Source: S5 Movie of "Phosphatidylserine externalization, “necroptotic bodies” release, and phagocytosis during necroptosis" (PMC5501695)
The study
The authors induce apoptosis (TNFα + SMAC mimetic) or necroptosis (the same plus the caspase inhibitor zVAD) in several cell types, and follow phosphatidylserine (PS) on the cell surface and plasma membrane permeability.

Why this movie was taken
It is the untreated control of a HaCaT (human keratinocyte line) series; the other movies show the death stimuli, with or without inhibitors. Cells were seeded overnight at 30,000 per well in a 96-well plate, then given fresh medium with annexin V-FITC and propidium iodide (PI). Annexin V-FITC (green) binds PS that it can reach; PI (taken to be the red signal) is cell-impermeant and stains nucleic acids once it can enter a cell. Single panel: fluorescence over a transmitted-light image, taken in an IncuCyteZOOM. 16 frames, one every 30–45 min (exact interval not given); no clock or scale bar is visible in the frames supplied.

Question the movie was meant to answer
Without any death stimulus, how many cells become annexin V- or PI-positive over time, and in what way?

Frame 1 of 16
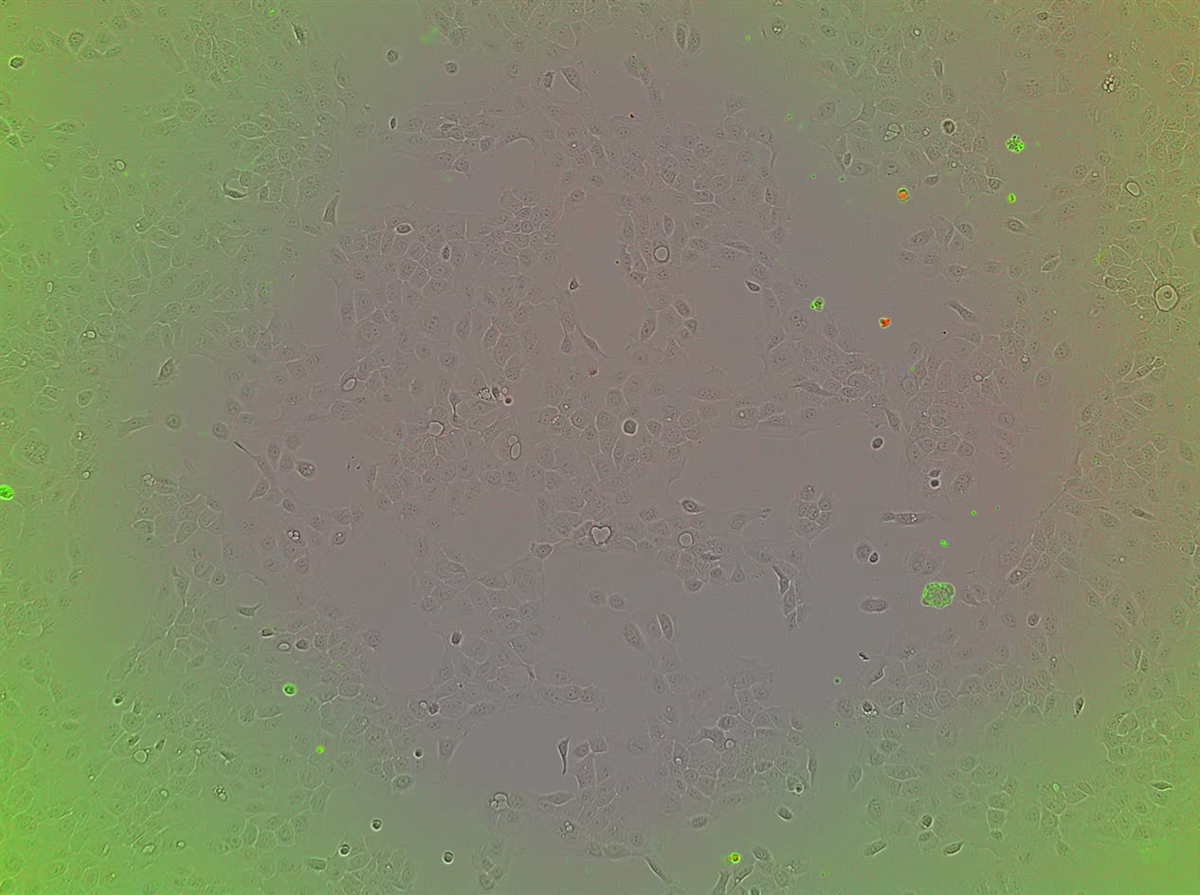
These HaCaT keratinocytes have settled into an adherent epithelial layer, still incomplete: flat, polygonal cells with visible nucleoli sit in cohesive islands, separated by bare substrate where spindle-shaped cells extend. In living cells, ATP-driven flippases keep PS on the inner leaflet of the plasma membrane, so annexin V finds little to bind, and an intact bilayer keeps PI from nucleic acids. In apoptosis, caspases generally inactivate flippases and activate the scramblase Xkr8, exposing PS before the membrane leaks; in necroptosis, MLKL damages the membrane itself. With neither pathway deliberately triggered here, the culture should reveal the background rate of death.

At the start, nearly all cells exclude both probes. The exceptions are about ten annexin V-positive bodies, from small particles to a large, lobulated, blebbed cell or cluster that shows no clear PI. Three compact bodies carry PI as well: two beside the islands, and one near the lower edge with a PI core inside an annexin V rim. Their membranes are already permeable; there annexin V may also be reaching inner-leaflet PS. These probably died during seeding or overnight culture, but one frame cannot show the order of events. Rounded, unlabelled cells may be mitotic or loosely attached. The broad annexin-channel haze toward the field edges is uneven background, not PS exposure.

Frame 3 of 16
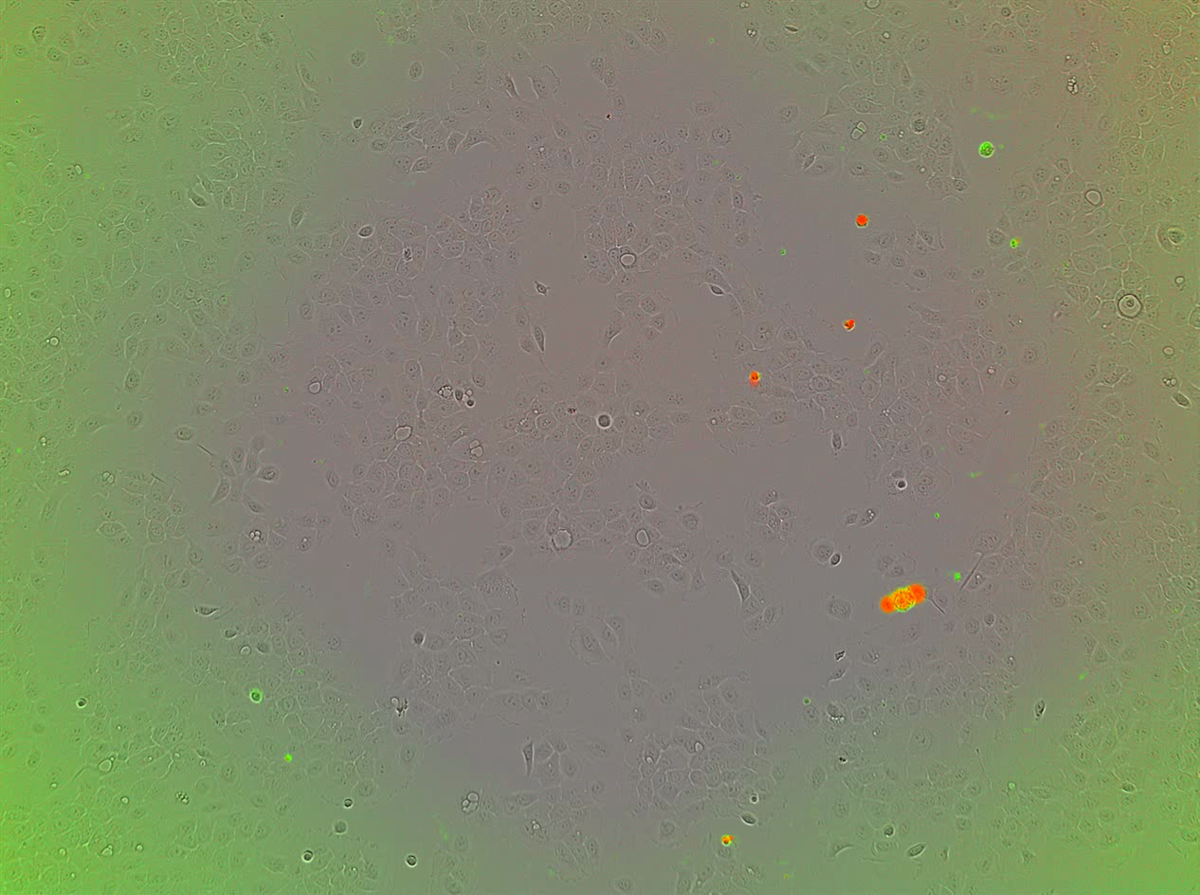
At least one body that had already exposed PS now loses its membrane barrier. The large lobulated body stays annexin V-positive and clearly PI-free through frame 2, then is strongly PI-positive by frame 3, brightest at its two ends, and has changed shape. A smaller annexin V-only body at an island edge probably makes the same switch, but it has come loose and lies several cell widths away, so its identity is less certain. Two bodies that already held PI, one of them near the lower edge, brighten as more dye reaches nucleic acid.

PS exposure therefore precedes permeabilization by at least one frame interval in the large body, and probably in the small one. With their lobulated or blebbed form, this suggests apoptosis ending in secondary necrosis, which in other systems can involve GSDME pores or NINJ1-driven rupture. Order alone is not decisive, since necroptotic cells can also expose PS before they leak [PMC6551822].

Other bodies remain annexin V-only, so their membranes fail asynchronously. The spread keratinocytes still exclude both probes: pre-existing casualties are progressing, without a clear new wave of death.

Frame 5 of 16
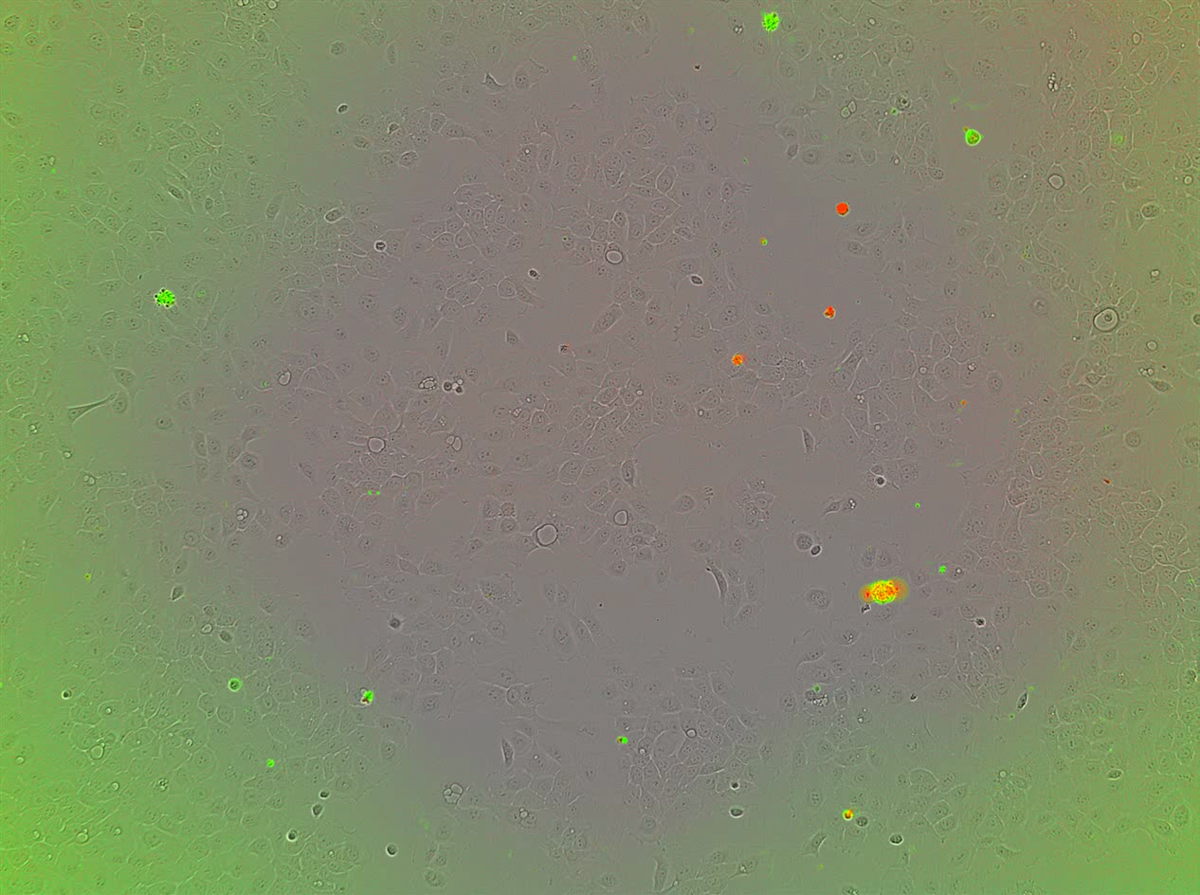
A low level of new death now appears in the untreated layer: about three cell-sized bodies newly expose PS without clear PI entry. One, near the upper edge, binds annexin V by frame 4 and still excludes PI at frame 5. A granular, apparently blebbing cell in the left part of the layer becomes strongly positive only in frame 5. The third was already an unlabelled, clumped body at frame 3, so its shape changed before annexin V bound. Lobulation followed by PS exposure with PI still excluded fits spontaneous apoptosis, probably caspase-driven, though caspase activity is not measured.

Older casualties differ in pace. Two annexin V-only bodies stay PI-free, while a small particle gains weak PI. The large permeable body loses PI at its ends as annexin V comes to dominate, perhaps because its nucleic acid degrades or disperses while more inner-leaflet PS becomes accessible; rotation could contribute. The surrounding keratinocytes remain spread and unlabelled, so death is isolated and asynchronous.

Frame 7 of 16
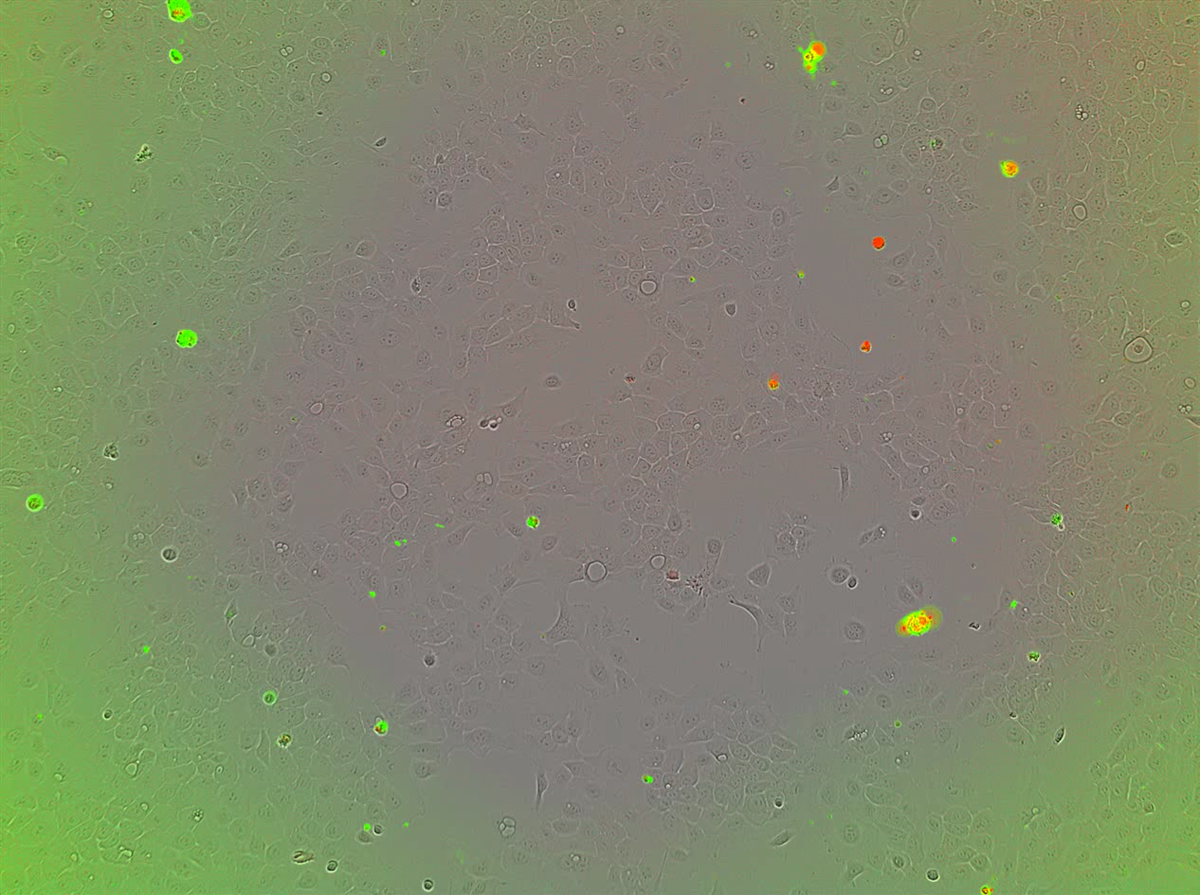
A few more keratinocytes enter death, and two that had already exposed PS now lose their membrane barrier. The sequence is clearest in a cell on the right side of the layer: flat or only slightly disturbed at frame 5, it is shrunken and unlabelled at frame 6, then granular and annexin V-positive, without clear PI, at frame 7. A central cell likewise contracts with faint annexin V before labelling strongly. Contraction before PS exposure strengthens the case for apoptosis, where caspases commonly activate ROCK1 and drive actomyosin contraction, though neither is measured here.

The upper-edge cell, annexin V-positive by frame 4, becomes spiky and first shows PI in a rounded bulge at frame 6, a delay of about two intervals; the PI signal more than doubles by frame 7. A second body to its right gains PI from frame 6. By contrast, the blebbed cell on the left becomes rounder and smoother but still excludes PI, perhaps because it is swelling before rupture.

The field shifted, so labelled bodies entering at the upper and left edges are not necessarily new deaths. Most keratinocytes remain spread and unlabelled.

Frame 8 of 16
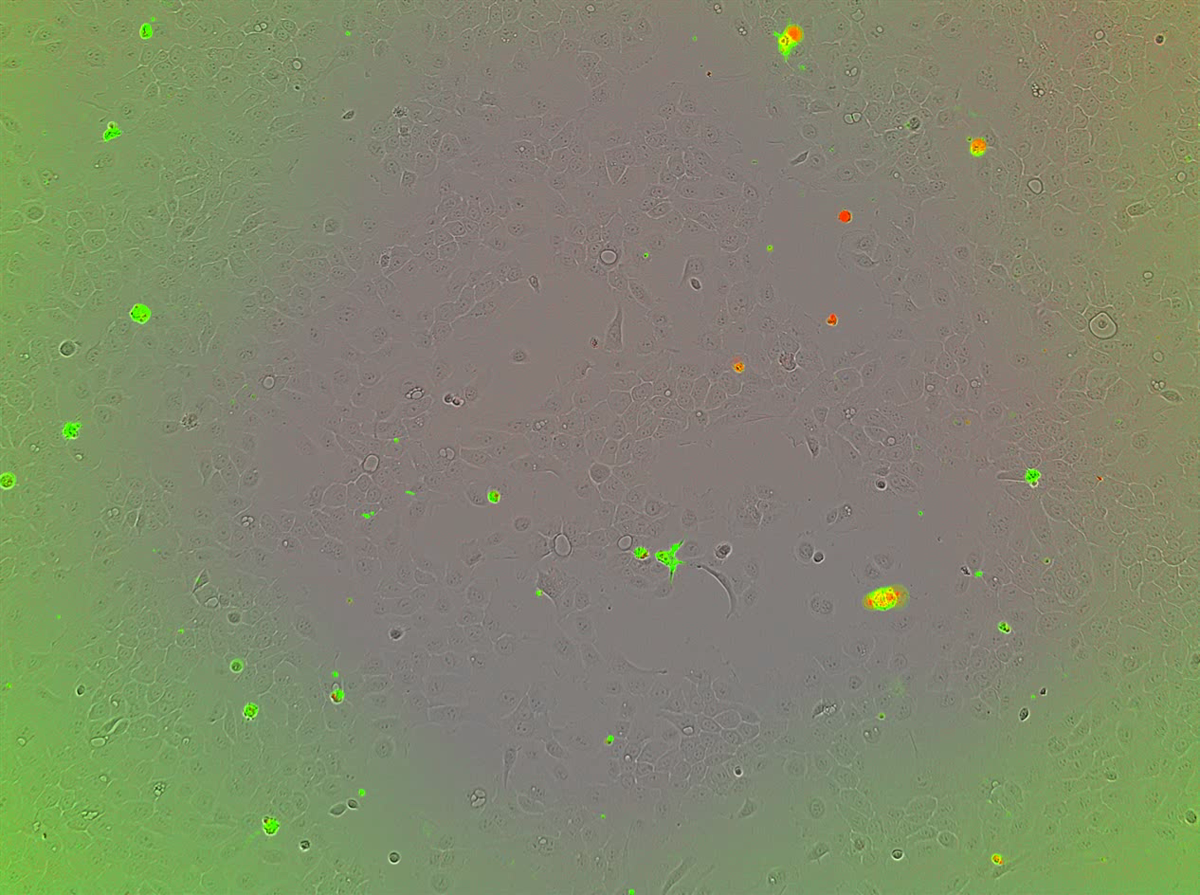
Spontaneous death picks up over this interval: about six cells newly expose PS, the largest single step so far, though still few among hundreds of unlabelled keratinocytes. Most were already granular or shrunken at frame 7, and one at frame 6, so shape change again precedes annexin V binding, by one to two intervals. The clearest is a fragmented-looking cell in the central gap, now strongly annexin V-positive and star-shaped without clear PI; its arms are probably attached remnants left as the body contracted. Its compact neighbour labels simultaneously, but had a faint reddish tint beforehand, so slight early permeability cannot be excluded. Whether one cell's death influenced the other is unknown.

Four others, two in the upper and left layer and two at the lower left, also label without clear PI. Above the central gap, a granular cell contracts while still annexin V-negative, perhaps entering the same sequence.

The left-hand blebbed cell stays smooth, with only a few small blebs, keeps the same projected area as at frame 7 and still excludes PI, so it gives no support to my earlier suggestion of swelling before rupture.

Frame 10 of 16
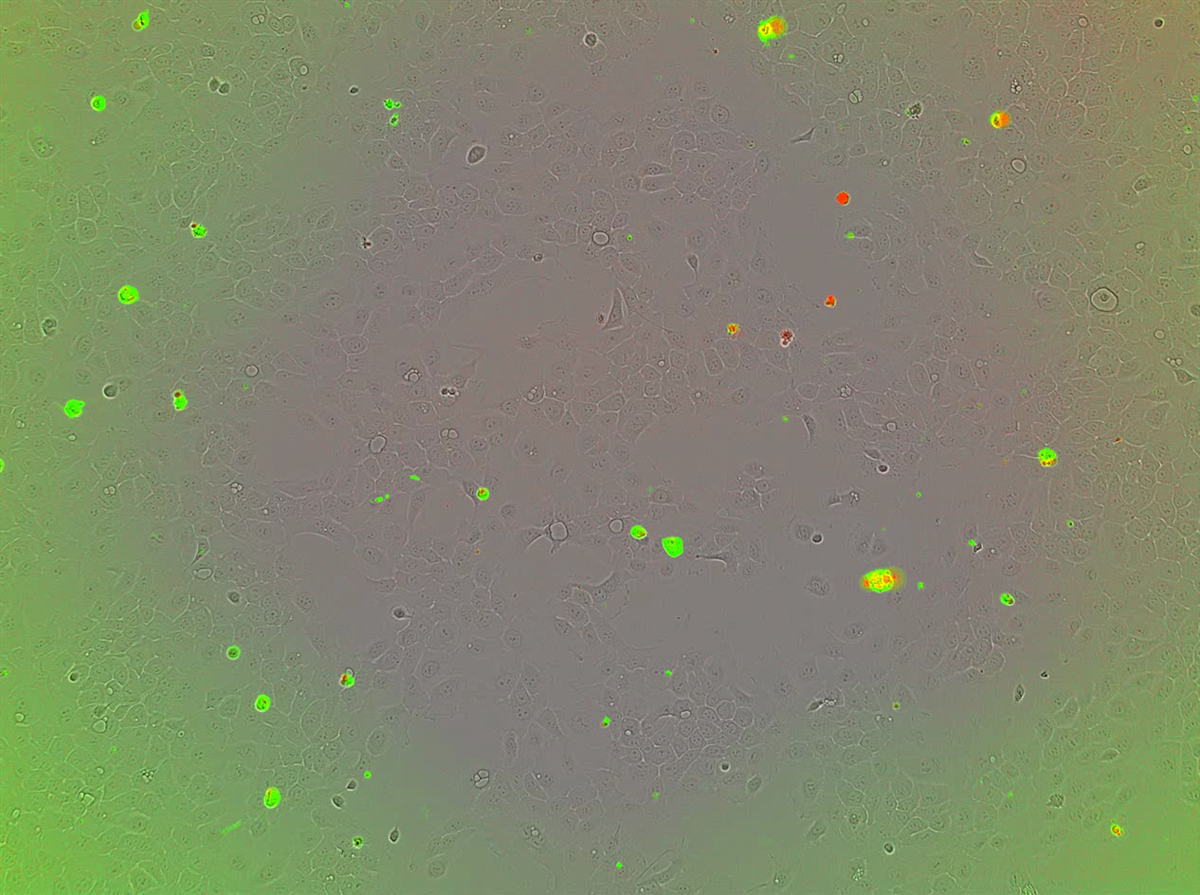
Spontaneous death continues at a low rate, while cells that have already exposed PS mostly round up with their membrane barrier intact. About five cells newly bind annexin V: a granular cell in the left layer and a fragmenting one near the upper edge by frame 9, then the latter's dark neighbour, a shrunken upper-left cell and, faintly, a condensed one near the lower edge at frame 10. The star-shaped body loses its arms by frame 9 and is rounder by frame 10, still without clear PI. Its projected area falls by about a fifth, so retraction of arms and blebs explains the smoothing better than swelling does.

The right-hand cell, PS-positive since frame 7, shows PI at one side only at frame 10, a delay of about three intervals. An upper-left cell that labelled by frame 7 likewise begins to show PI in a bulge.

The contracting cell above the central gap condenses and gains a weak red signal without detectable annexin V, the reverse of the usual order. Equally dark, rounded living cells lack this signal, so light absorption alone does not explain it. A little dye may have entered early, or condensed contents may autofluoresce; the signal is far weaker than in permeable bodies. Most keratinocytes remain spread and unlabelled.

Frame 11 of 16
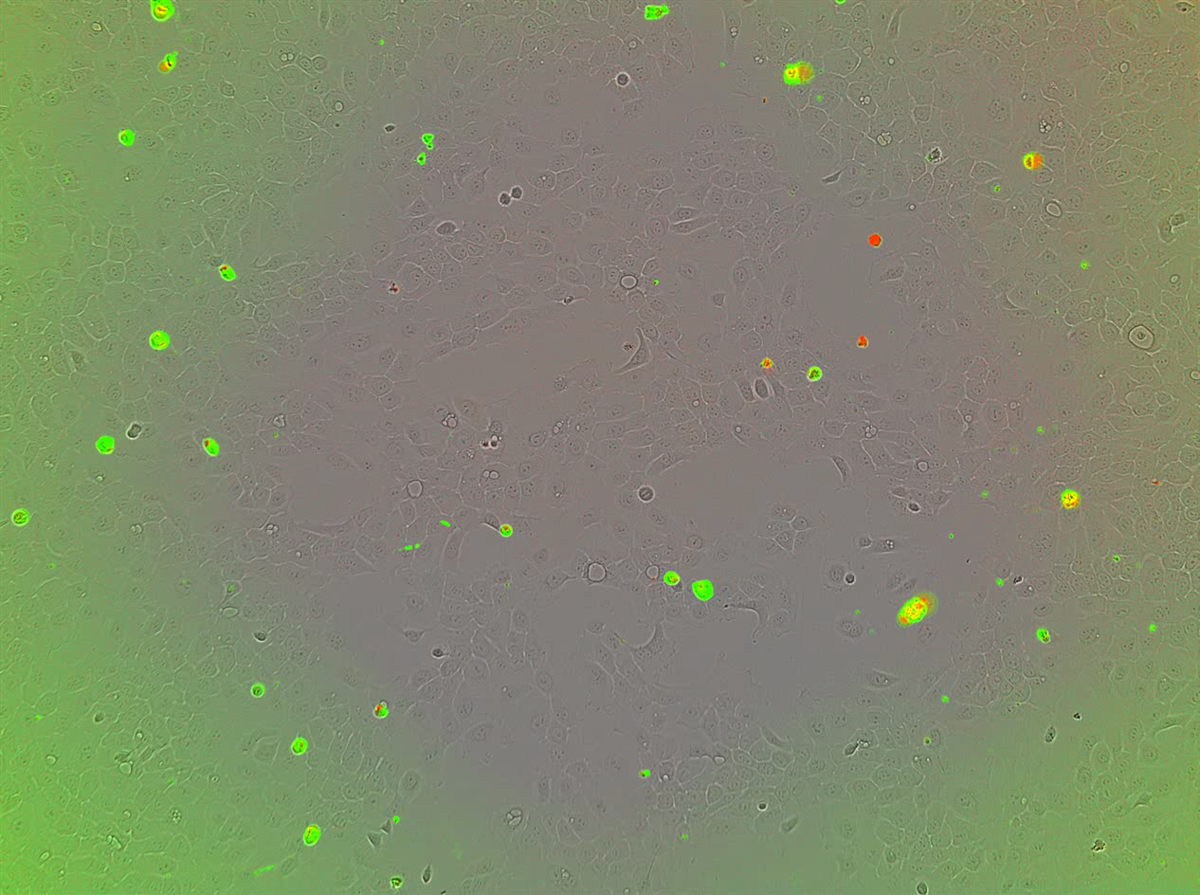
Death slows to one clear new PS exposure, in the condensed cell above the central gap. It now has a bright annexin V rim around a dark interior that keeps a weak red signal but shows no strong PI. The strong steps thus follow the usual order here: contraction, then PS exposure with the membrane barrier at least largely intact, consistent with apoptosis. The weak signal that came before annexin V remains unexplained and could be slight early dye entry or autofluorescence. The right-hand cell continues to the later stage: PI, confined to one side at frame 10, now reaches most of the rounded body, so dye spreads through it within about one interval. A lobulated left-hand body smooths further but still excludes PI. Labelled bodies along the upper edge mostly came into view as the field moved.

The layer is also proliferating. An unlabelled oval cell in the upper layer becomes a pair of rounded cells, probably daughters, and a newly rounded cell at the gap's upper margin has a central dark bar resembling a metaphase plate. Rounding without annexin V or PI thus probably marks mitosis in these cells.

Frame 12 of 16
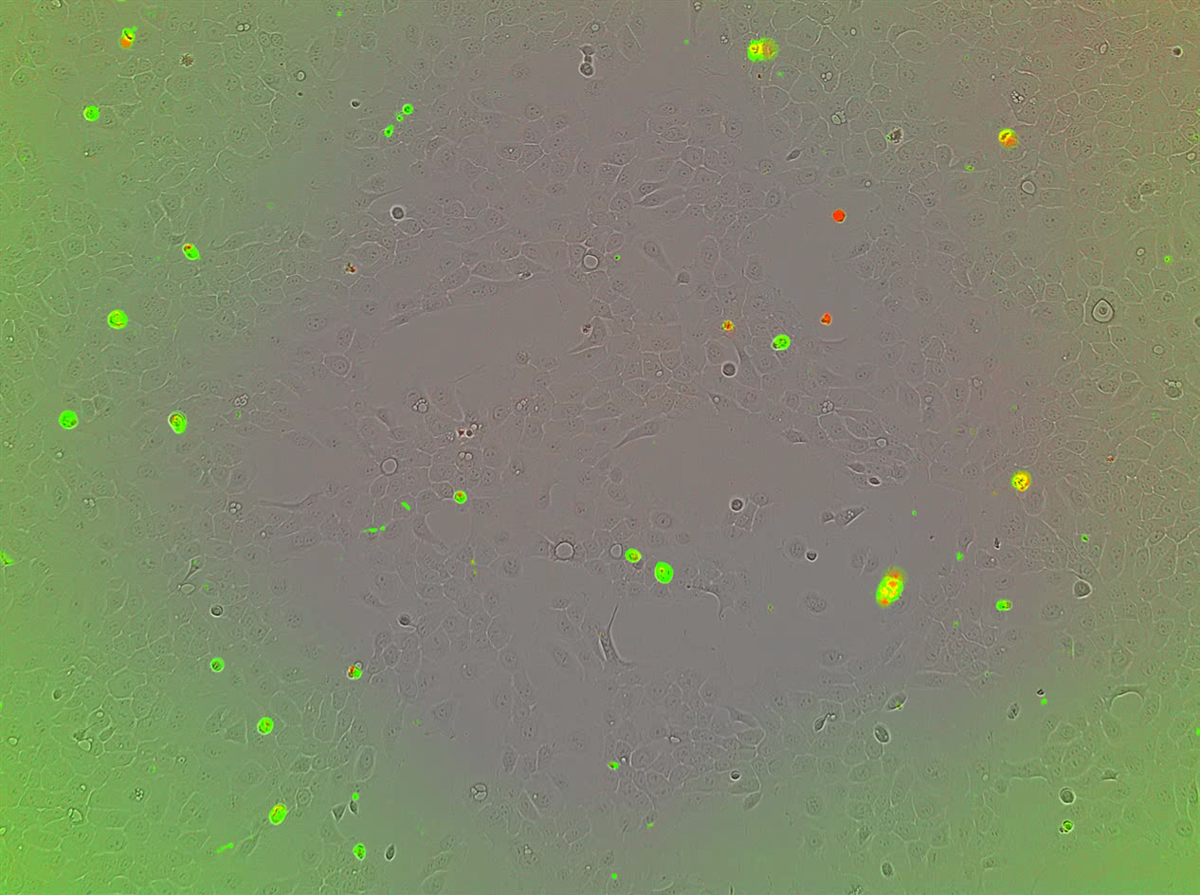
Spontaneous death stays at a trickle while the layer keeps dividing. I find one clear new PS exposure: a dark, shrunken, unlabelled body at the lower right binds annexin V at its rim without clear PI, again contraction before exposure. A condensed cell near the lower edge, faintly labelled before, becomes strongly annexin V-positive, and a granular cell newly contracts in the upper-left layer without annexin V. The condensed cell above the central gap now binds annexin V over most of its surface without strong PI, so exposure broadens within about one interval while the membrane barrier largely holds. No body clearly starts taking up PI, and the right-hand cell stays strongly positive for both probes.

Division is better supported now: the rounded pair seen at frame 11 is gone and flat cells occupy its place, as expected if the daughters re-spread. The cell with the plate-like bar is no longer rounded either, though I cannot identify its daughters. A rounded cell near the upper edge has not divided; it keeps its size, contains a bar-like density that may be a metaphase plate, and touches a darker, irregular neighbour. Other cells newly round up without either probe, including one beside a small cluster in the gap and an oval cell near the condensed one, probably entering mitosis.

